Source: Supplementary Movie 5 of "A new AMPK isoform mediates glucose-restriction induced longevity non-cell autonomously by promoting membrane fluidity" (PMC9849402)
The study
The authors feed C. elegans either control E. coli (AL diet) or E. coli mutants low in glucose (glucose-restricted, GR, diet) and test how the diet, and the worm's energy sensor AMPK (catalytic subunit gene aak-2), affect lifespan, fat and membrane properties.

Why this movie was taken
It is one of a set of FRAP (fluorescence recovery after photobleaching) recordings used to measure membrane fluidity. Movies 5 and 6 appear to be the AL and GR pair for aak-2(ok524) mutants carrying an aak-2a::gfp transgene; this one is probably AL, but the diet is not labelled. Green is membrane-associated GFP (GFP-CAAX) made in intestinal cells; AAK-2a::GFP is also present, reported in head neurons and excretory cells. Worms are at L2-L3 stage. A circular spot of intestinal membrane (radius 0.75 µm) is bleached with a 488 nm laser for 5 s; the small circle marked 1 is probably this spot. Confocal; methods give one image every 2.0 s for 90 s, but the file has 41 frames and no clock. No scale bar.

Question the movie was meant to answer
How does GFP fluorescence in the bleached spot of intestinal membrane change over time in this worm?

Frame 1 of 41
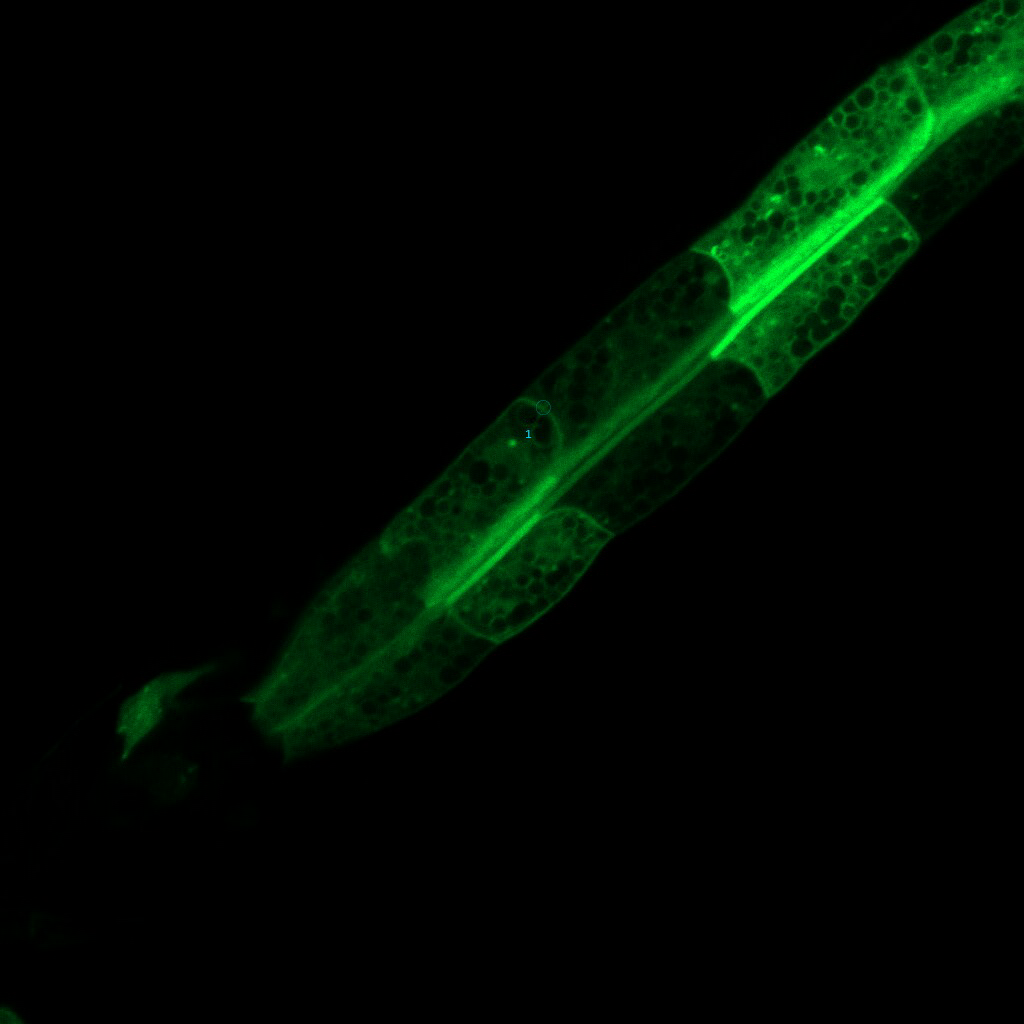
The intestine of this larva is a tube of large epithelial cells, mostly facing each other in pairs around a narrow lumen, which absorb nutrients and store fat. GFP-CAAX should be held by a lipid anchor in the cytoplasmic leaflet of their membranes. It is strongest along the lumen, where the apical brush border, known to be packed with microvilli, concentrates membrane, and thinner along the curved lateral borders between neighbours. The many round unlabelled bodies in the cytoplasm are probably lipid droplets and gut granules. Reporter level changes abruptly from cell to cell, so expression is mosaic. The labelled patch beyond the tapered end of the gut may be AAK-2a::GFP in head cells, but the frame cannot establish this.

The experiment will destroy GFP in a small patch of membrane and ask how quickly intact reporter diffuses in from alongside. Faster return suggests a more fluid membrane, a property set by lipid composition that diet and AMPK might alter. The circled spot lies on a lateral border between a moderately labelled cell and a dimmer one, so the brighter cell probably supplies most of its signal. That border still carries GFP through the circle, so the membrane is probably in its pre-bleach state.

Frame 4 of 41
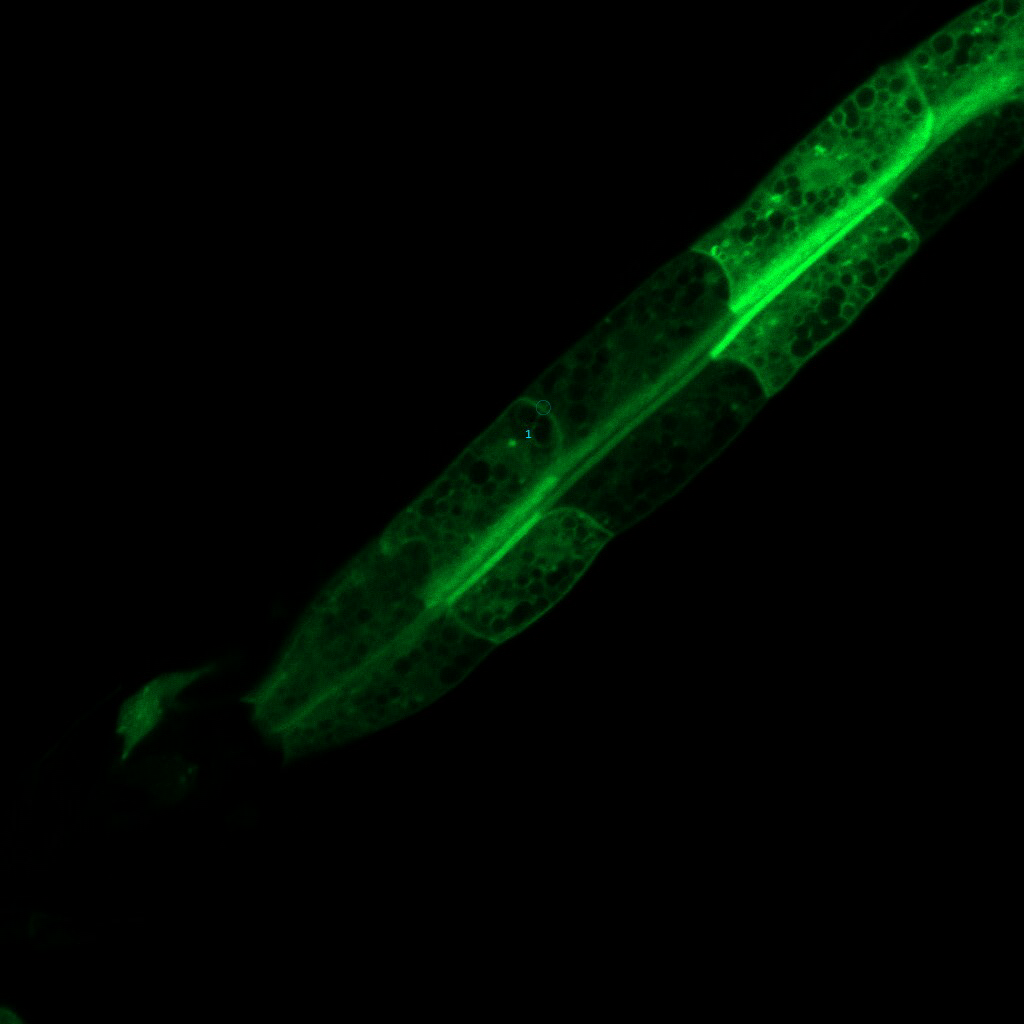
The circled stretch of lateral membrane has not visibly lost its GFP in a local way, so this interval looks like baseline, before a bleach. The border still carries reporter through the circle. It is somewhat fainter than at the start, but so are the neighbouring cytoplasm and the brush border of cells well away from the spot. A loss shared by the whole gut is probably mild bleaching from scanning or a small focus shift, and would have to be corrected for before any recovery is read as membrane fluidity.

The intestine itself holds still: the cell borders, lumen and most of the round unlabelled bodies keep their places, so the same membrane probably stays in the circle. The strong GFP steps between neighbouring cells also persist. That fits a lipid-anchored reporter confined to each cell's own membranes, so any refill should come along the membranes or from the cytoplasm of the same cell, not from across the border.

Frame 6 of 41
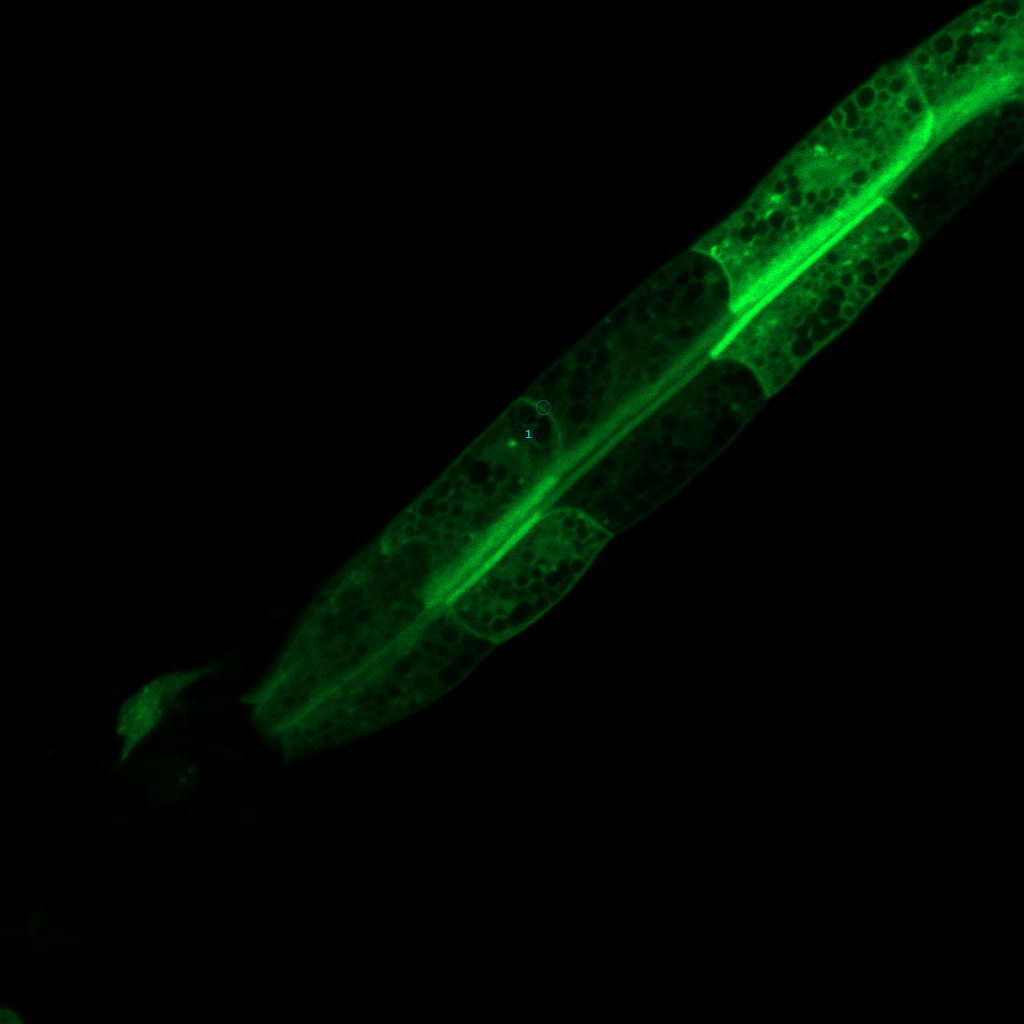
The intestine still holds its baseline: no GFP-CAAX has been lost specifically at the target. The lateral border stays labelled on both sides of the circle and within it, and its strength matches the previous interval to within a few percent, the size of ordinary flicker. The cytoplasm of the two flanking cells is equally steady, so there is no sign of a partial local bleach.

The whole-gut fading has also slowed. Cells far from the spot lost about 4% between frames 1 and 4 but only about 1% since then, including the strongly expressing pair and their brush border. Cell outlines and unlabelled bodies stay sharp and in place, which makes a focus shift less likely and favours photobleaching by the imaging scans, perhaps of a fraction that goes dark quickly. The brightest cells keep their large reporter excess over neighbours, so the fading probably reflects fluorophore loss rather than GFP moving between cells. Nothing yet measures the fluidity of the membrane.

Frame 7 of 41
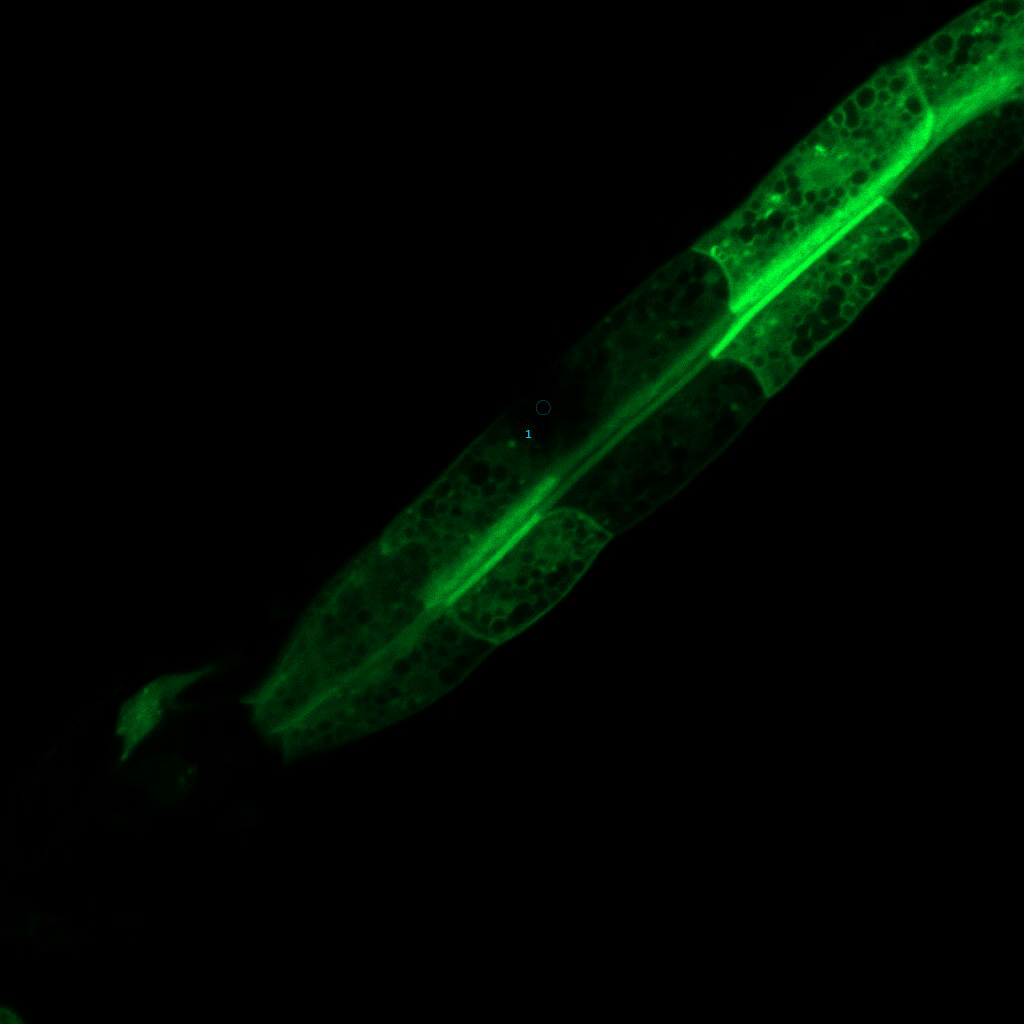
The intestinal cells have now lost GFP at the target, so the bleach came between these two images and frames 1 to 6 were all pre-bleach. The lateral border keeps only about a tenth of its earlier signal, inside the circle and along nearly all the rest of its arc, and the adjoining outer (basal) membrane and the cytoplasm of both neighbouring cells are dark too. Distant cells and their brush borders are almost unchanged, and the gut has not moved, so this is destroyed fluorophore, not a focus shift or withdrawn membrane.

The loss fades smoothly outward and is still about half at roughly 5 µm, if the circle's radius is 0.75 µm. The cell facing the dimmer one across the lumen has also lost a little over a tenth of its signal. GFP should not cross between cells, so stray bleaching light probably contributed, alongside diffusion through the beam during the long 5 s exposure. Averaged over the visible section, the two flanking cells have lost about a quarter to a third of their reporter. Refill must come from membrane and cytoplasm deeper in each cell, so its speed will reflect this larger zone as well as fluidity.

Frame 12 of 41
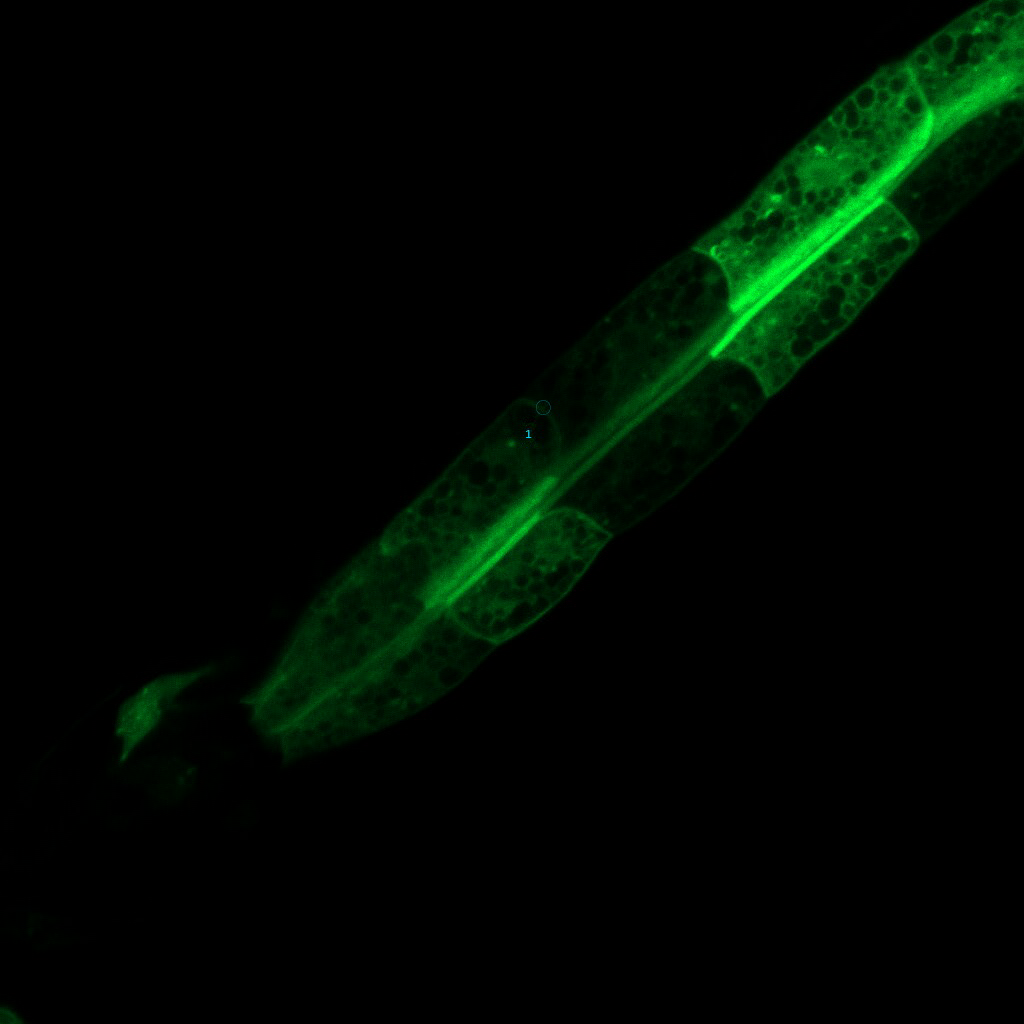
The two cells beside the target are refilling their bleached zone with intact GFP. The lateral border has returned as a faint continuous arc from the outer surface toward the lumen, passing through the circle, and the nearby outer membrane is traceable again. The arc was already discernible at frame 8 with about a fifth of its original signal, some 2 s after the first bleached image if frames are 2 s apart, and now has a little over 40%. New GFP would take far longer to fold and mature, so this is existing reporter moving in.

The cytoplasm is refilling too, but unevenly. Within about 4 µm of the spot the dimmer cell has risen from roughly 13% to 35% of its earlier signal, so its dark gap is shallower yet still plain, while cytoplasm around 10 µm away has lost a little. That is what net movement into the gap would produce. The border therefore probably gains GFP-CAAX both by diffusion within the membrane and by exchange with internal pools, and the refill rate is not a pure measure of fluidity. Sharp GFP steps between cells persist, supporting supply from within each cell.

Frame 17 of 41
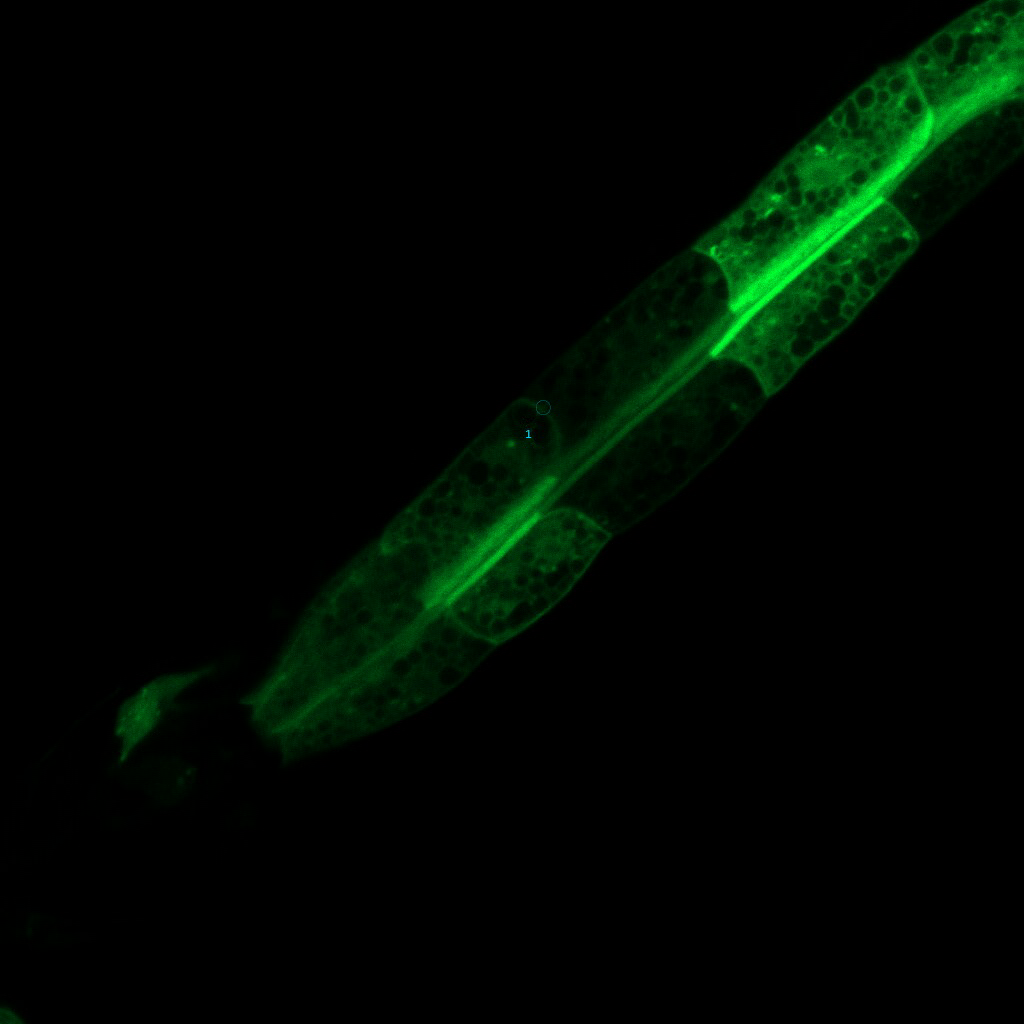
The two cells flanking the target keep refilling, more slowly than at first. The lateral border reads as a firmer arc from the outer surface, through the circle and down toward the lumen, and has now regained a little over half of its pre-bleach signal. Around it, the moderately labelled cell's cytoplasm has filled in enough to outline a large round body just inside the border. The same body was dark before the bleach, so it is probably a droplet or granule that excludes GFP, not reporter still missing.

A slowing return is expected as the difference between bleached and intact pools shrinks, but that difference has not closed. Cytoplasm near the spot holds about half of its earlier signal, whereas distant parts of the same cells still hold about 80% and are slowly falling. Reporter is therefore probably still flowing toward the spot. Imaging loss accounts for only a few percent of the border's deficit. In the moderately labelled cell across the lumen, a few unlabelled bodies have shifted slightly.

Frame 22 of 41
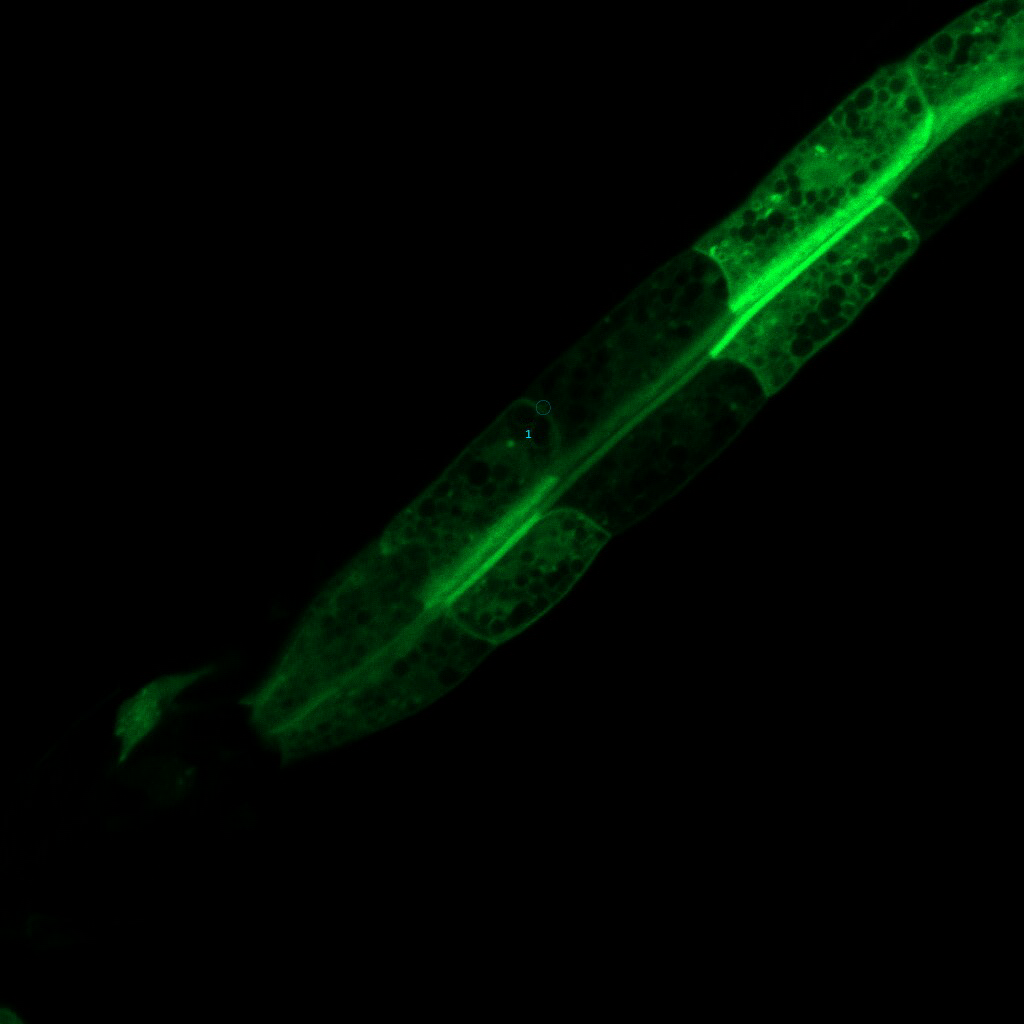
The two bleached cells are still regaining signal at the border, slowly. Roughly 30 s after the first bleached image, if frames are 2 s apart, the lateral border has climbed to about 55 to 65% of its pre-bleach strength, a further gain of about a tenth over the past 10 s and well above frame-to-frame flicker. Most of the return came early, with half of the eventual rise probably complete within about 10 s.

GFP is not yet evenly mixed inside these cells. In the moderately labelled cell, cytoplasm around 5 µm from the spot holds about two thirds of its earlier signal, while the far end still holds over 80% and keeps declining. That gradient can go on feeding the border. A final level below the start need not mean that some reporter is immobile: the wide bleach destroyed part of each cell's finite supply, and scanning removes a little more.

The dark round area just inside the border persists while the cytoplasm around it is labelled, supporting a body that excludes GFP. The border itself has crept about a quarter of a micrometre toward the moderately labelled cell since the bleach, so a fixed circle begins to miss part of it.

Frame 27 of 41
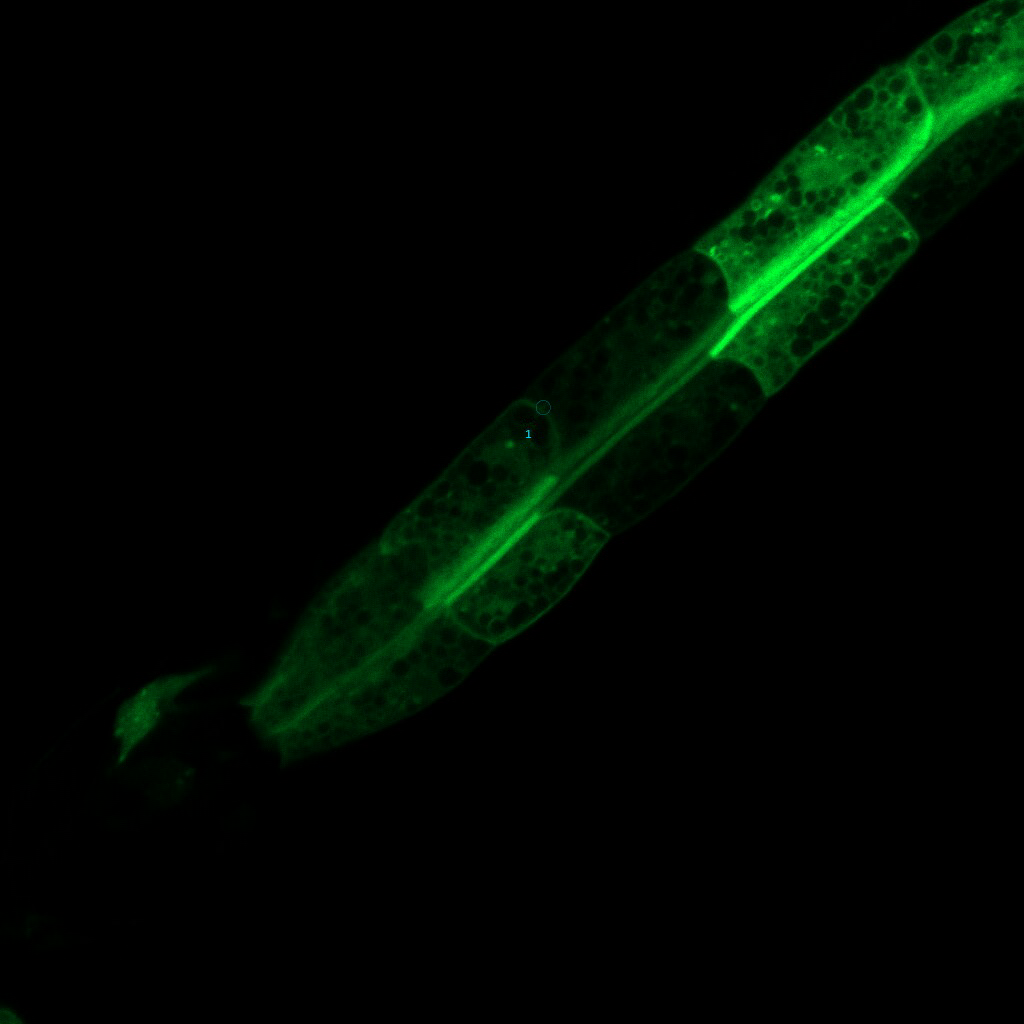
The two bleached cells are approaching a plateau but have not quite reached it. About 40 s after the first bleached image, if frames are 2 s apart, the lateral border has gained only another 3% or so of its original signal over 10 s, reaching about 60 to 65%. The gain is visible only when several images are averaged. Distant cytoplasm in both cells keeps falling toward the level near the spot, so GFP-CAAX is probably still redistributing, with a shrinking difference to drive it. The early rise carries most of the information about mobility.

The GFP steps between neighbouring cells remain sharp, so there is still no sign of reporter crossing between them. Inside the dimmer bleached cell, far from the circle, a small ring of GFP roughly 1.5 µm across has come into view since about frame 22. It may be reporter on the membrane of an organelle, which would fit an internal membrane pool, and either movement of that organelle or slight focus drift could have brought it into the section.

